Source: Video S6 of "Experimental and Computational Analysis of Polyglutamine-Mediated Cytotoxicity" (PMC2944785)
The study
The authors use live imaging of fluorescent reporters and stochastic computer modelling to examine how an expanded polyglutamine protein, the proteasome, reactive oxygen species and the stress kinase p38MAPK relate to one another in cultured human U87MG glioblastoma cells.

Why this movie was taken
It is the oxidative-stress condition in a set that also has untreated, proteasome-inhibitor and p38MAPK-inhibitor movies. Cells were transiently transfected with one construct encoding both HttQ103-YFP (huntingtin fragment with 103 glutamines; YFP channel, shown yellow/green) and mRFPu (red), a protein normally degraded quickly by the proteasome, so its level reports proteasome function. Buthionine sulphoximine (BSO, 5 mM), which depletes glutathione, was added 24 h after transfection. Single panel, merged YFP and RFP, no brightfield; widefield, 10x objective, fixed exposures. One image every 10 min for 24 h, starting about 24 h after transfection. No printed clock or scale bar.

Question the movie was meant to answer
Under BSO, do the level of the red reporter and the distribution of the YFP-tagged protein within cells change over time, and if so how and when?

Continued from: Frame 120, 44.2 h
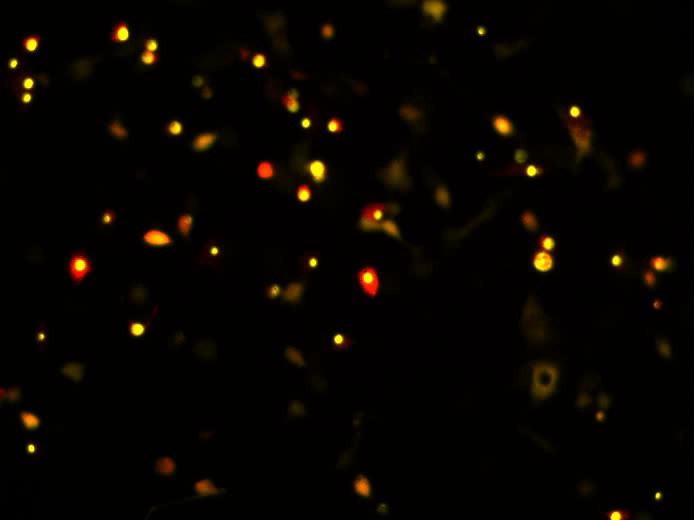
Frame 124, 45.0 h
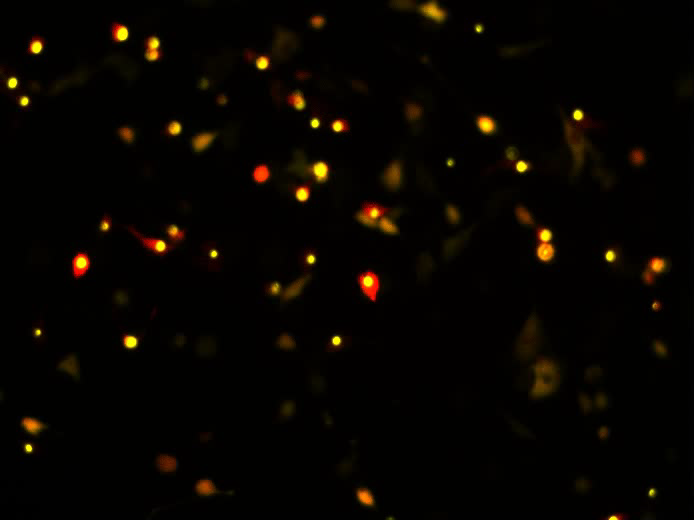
Soluble HttQ103-YFP collapses into inclusions in what appear to be both members of the former contacting pair, after many hours of high mRFPu without visible aggregation. The smaller neighbour starts first, with a YFP-rich patch already present at 44.4 h that sharpens into a focus over the next frames. The spindle-shaped partner is diffuse at 44.4 h, has a focus by 44.6 h, and by 45.0 h extends a strongly mRFPu-filled tail. As in the central cell earlier, high mRFPu preceded the inclusion, so impaired degradation or small unresolved aggregates could come first; strong synthesis remains an alternative. Draining YFP also unmasks mRFPu.

The swollen, rounded cell on the right loses more than half of its YFP signal between 44.4 and 44.6 h, its mRFPu falls less, and YFP is climbing again by 45.0 h. An aggregate could hardly be destroyed and rebuilt that fast, so a rounded cell moving through focus is the likelier explanation.

Below it, the hole shrinks by 45.0 h as the unlabelled round cell lying there in brightfield moves off, which supports displacement by a neighbour. About half of the inclusion-free cells remain shifted toward mRFPu.

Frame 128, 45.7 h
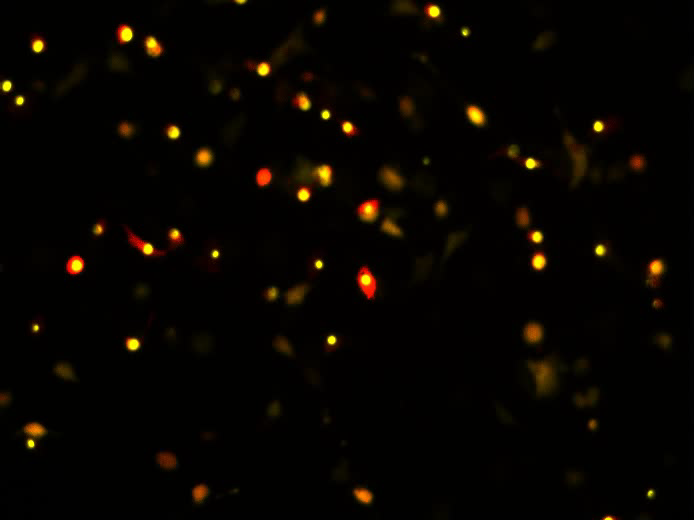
The grainy, swollen cell on the right shows a compact HttQ103-YFP inclusion again. Its YFP brightens by 45.2 h, concentrates into a core by 45.4 h, and sits inside a narrow mRFPu-containing rim by 45.7 h. Its YFP total returns to about what it was before the swelling, so permanent rupture or aggregate loss can be set aside. The inclusion most likely stayed intact while the rounded cell carried it out of focus; temporary loosening followed by renewed recruitment is possible.

The bright top-edge cell that rounded earlier now collapses its soluble HttQ103-YFP into an inclusion: it is still elongated and diffuse at 45.4 h, has a focus by 45.5 h, and keeps mRFPu around it at 45.7 h.

Just above the cell that had the hole, a spread cell rounds between 45.5 and 45.7 h, concentrating both reporters without an inclusion. Mitotic entry or detachment could explain this. The hole itself is no longer distinct, now that the round, unlabelled neighbour has moved away. About half of the inclusion-free cells have a raised mRFPu balance.

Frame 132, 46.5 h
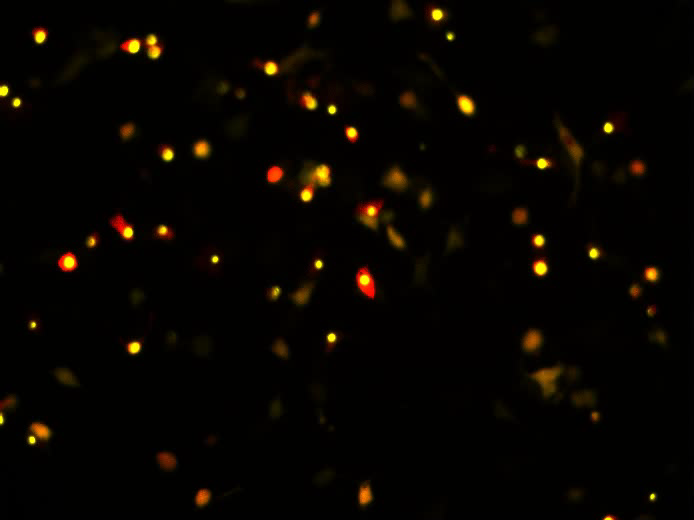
No clear new conversion of soluble HttQ103-YFP appears in this interval. A rounded cell near the right margin tightens its YFP between 45.7 and 46.5 h, but it was just as compact at about 42.9 h and broadened in between, so this is probably a rounded cell shifting in focus or shape, not a fresh inclusion. The grainy body that touched it moves away by about 46.3 h, so that is more likely a neighbour or shed material than part of the same cell.

The former spindle-shaped partner pulls in both mRFPu-filled ends by 46.1 h and stays short, with its inclusion pushed to one side. Its mRFPu looks denser, but contraction explains that without further accumulation, and the reshaping suggests that the cell still controls its cytoskeleton.

The rounded cell above the one with the former hole is still a single smooth sphere about 45 minutes after rounding, which is within the usual length of mitosis, so division remains open. The round, mRFPu-rich cell near the centre still has no inclusion, so high mRFPu does not promptly lead to one. More than half of the inclusion-free cells now show a raised mRFPu balance.

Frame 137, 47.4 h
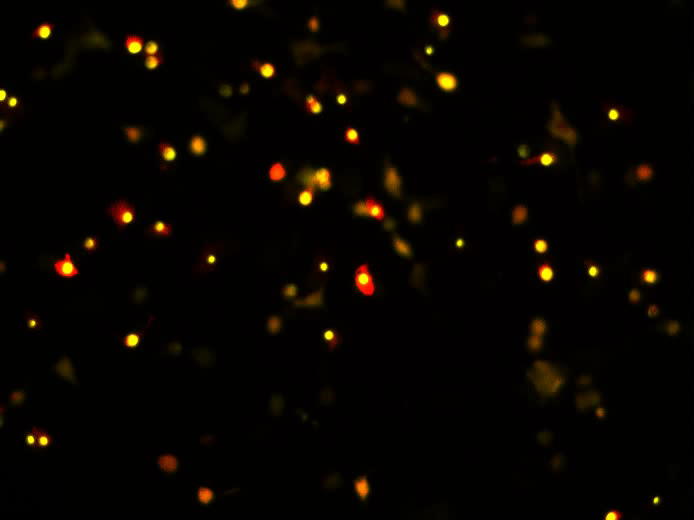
Soluble HttQ103-YFP collapses into inclusions in two more cells. A dim, spread cell right of centre is diffuse at 46.7 h, shows a faint focus by 46.9 h, and by 47.1 h has lost nearly all its diffuse YFP. At lower left, the brighter cell beside an older inclusion is still diffuse at 47.1 h but has a compact focus by 47.2 h, with mRFPu left around it.

The rounded cell above the one with the former hole becomes two-lobed by 46.7 h and two similar, touching, diffuse bodies by 47.4 h. Mitosis is now the best reading, since the matching brightfield movie shows a smooth sphere splitting in two, though blebbing is not fully excluded. Some cells therefore still divide late in BSO.

The left flat cell's mRFPu halo sprouts projections by 47.4 h, while a nearby inclusion-bearing cell spreads and its mRFPu thins, so shape still affects reporter brightness. The round, mRFPu-rich central cell lacks an inclusion. After about 23 h of BSO, roughly 55% of inclusion-free cells have a raised mRFPu balance and about a quarter a strong one, so the rise is broad but uneven.

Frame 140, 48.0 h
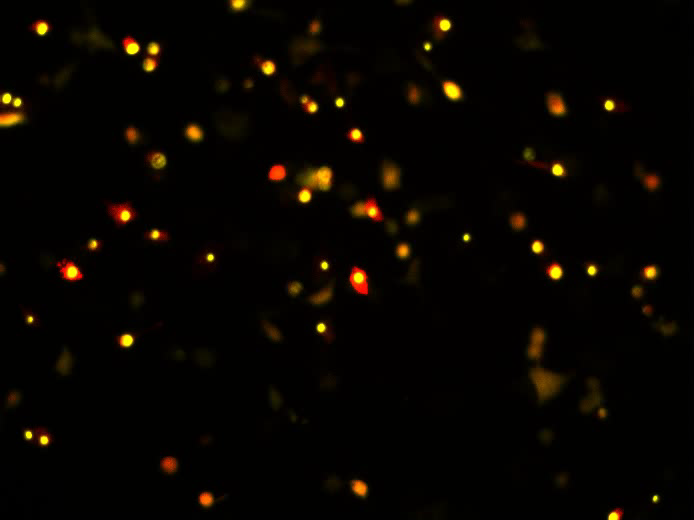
No clear new HttQ103-YFP conversion appears in this last interval; instead, two inclusion-bearing cells change in ways that could be early failure. In the upper-left cell, a compact inclusion with an mRFPu halo becomes a larger, grainy YFP sphere by 47.6 h and stays that way through 48.0 h. Its halo dims by about a third but does not disappear, and the cell rounds up brightly in the matching brightfield movie, so rupture is not shown; the similar cell that later looked compact again makes rounding out of focus at least as likely. The left flat cell's mRFPu projection breaks into small speckles by 48.0 h while its inclusion stays compact, suggesting blebbing or fragmentation after hours of high mRFPu.

At upper right, a spread, diffuse cell rounds up without an inclusion; it is probably the unconverted sister of the earlier division. The round, mRFPu-rich central cell also remains unconverted.

Across 24 h under BSO, HttQ103 moved into inclusions cell by cell, while mRFPu rose slowly across many inclusion-free cells and strongly in a minority. The untreated movie shows almost no such mRFPu rise and more inclusions, which links the mRFPu change to BSO, although only one field of each is available.

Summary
Each U87MG cell balances production of aggregation-prone HttQ103-YFP and proteasome-degraded mRFPu against inclusion formation and degradation. When imaging began, about two hours before the 24.0 h frame, only one cell held bright foci; at 24.0 h there were about six. Cells then converted one at a time, giving about 17 foci at 34.0 h, 27 at 40.1 h and 40 at 48.0 h. In well-resolved cells (about 31 h and 41 h), a focus appeared and most diffuse YFP drained within roughly half an hour, while mRFPu stayed beside it. Rare nucleation followed by rapid recruitment would explain this, as polyQ peptides do in vitro (PMC3468392); dim cells usually made smaller inclusions.

mRFPu rose gradually and unevenly. The share of inclusion-free cells with a raised mRFPu-to-YFP balance grew from about 9% at 24.0 h to 29% at 30.0 h, 42% at 35.7 h and 55% at 48.0 h. The rise was strongest in the left flat cell, a contacting pair, a central cell and a small rounded cell. Many inclusion-bearing cells kept moving, and several diffuse cells apparently divided (about 32.5, 34.0, 40.8 and 46.7 h). One cell ruptured at about 30.5 h, losing soluble mRFPu but keeping its aggregate.

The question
Under BSO both readouts changed. HttQ103-YFP redistribution is clear but slow and unsynchronised: mostly diffuse at 24.0 h, with about 30 inclusion-free labelled cells in view throughout. The mRFPu increase starts by about 30 h, is broad by 35.7 h and levels off near 40-48 h; it appears in cells without inclusions, so it does not require a visible one. In three examples (foci at 35.9, 41.0 and 44.6 h) high mRFPu preceded the inclusion. In the untreated movie the mRFPu balance of inclusion-free cells stayed nearly flat, while foci reached about 50 and almost no inclusion-free cells remained. BSO therefore appears to raise mRFPu and, if anything, slow inclusion formation, consistent with the authors' caption for the companion brightfield movie of this field, which reports proteasome dysfunction without inclusion formation, although inclusions did form here. One field per condition, merged and partly saturated signals, different starting states and no direct measure of oxidation or proteasome activity limit this.

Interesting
1. Probable sisters diverged twice: one converted at about 41.0 h while the other probably stayed diffuse to 48.0 h, and one of an earlier pair converted at about 36.3 h while the other stayed diffuse to at least 41.8 h. Chance nucleation or unequal inheritance of a tiny seed could explain this. The divergence is fairly certain, its cause is not. Track many sister pairs and compare their conversion times with unrelated, expression-matched cells.

2. A small, rounded cell near the centre increased its mRFPu more than tenfold between 28.5 and 36.1 h without shrinking, then stayed high and inclusion-free to 48.0 h. Sustained mRFPu accumulation may therefore be insufficient for aggregation, or this dim cell may have too little HttQ103. I am fairly confident it is one cell. Photobleaching the reporter and blocking synthesis would separate degradation from production.

3. One inclusion became a swollen, grainy sphere at about 44.0 h, then looked compact again by 45.7 h with its YFP total restored. A rounded cell moving out of focus is the simplest explanation, because it stayed bright and round in brightfield; confidence in reversible loosening is low. Confocal stacks, FRAP and a membrane-integrity dye would test it.

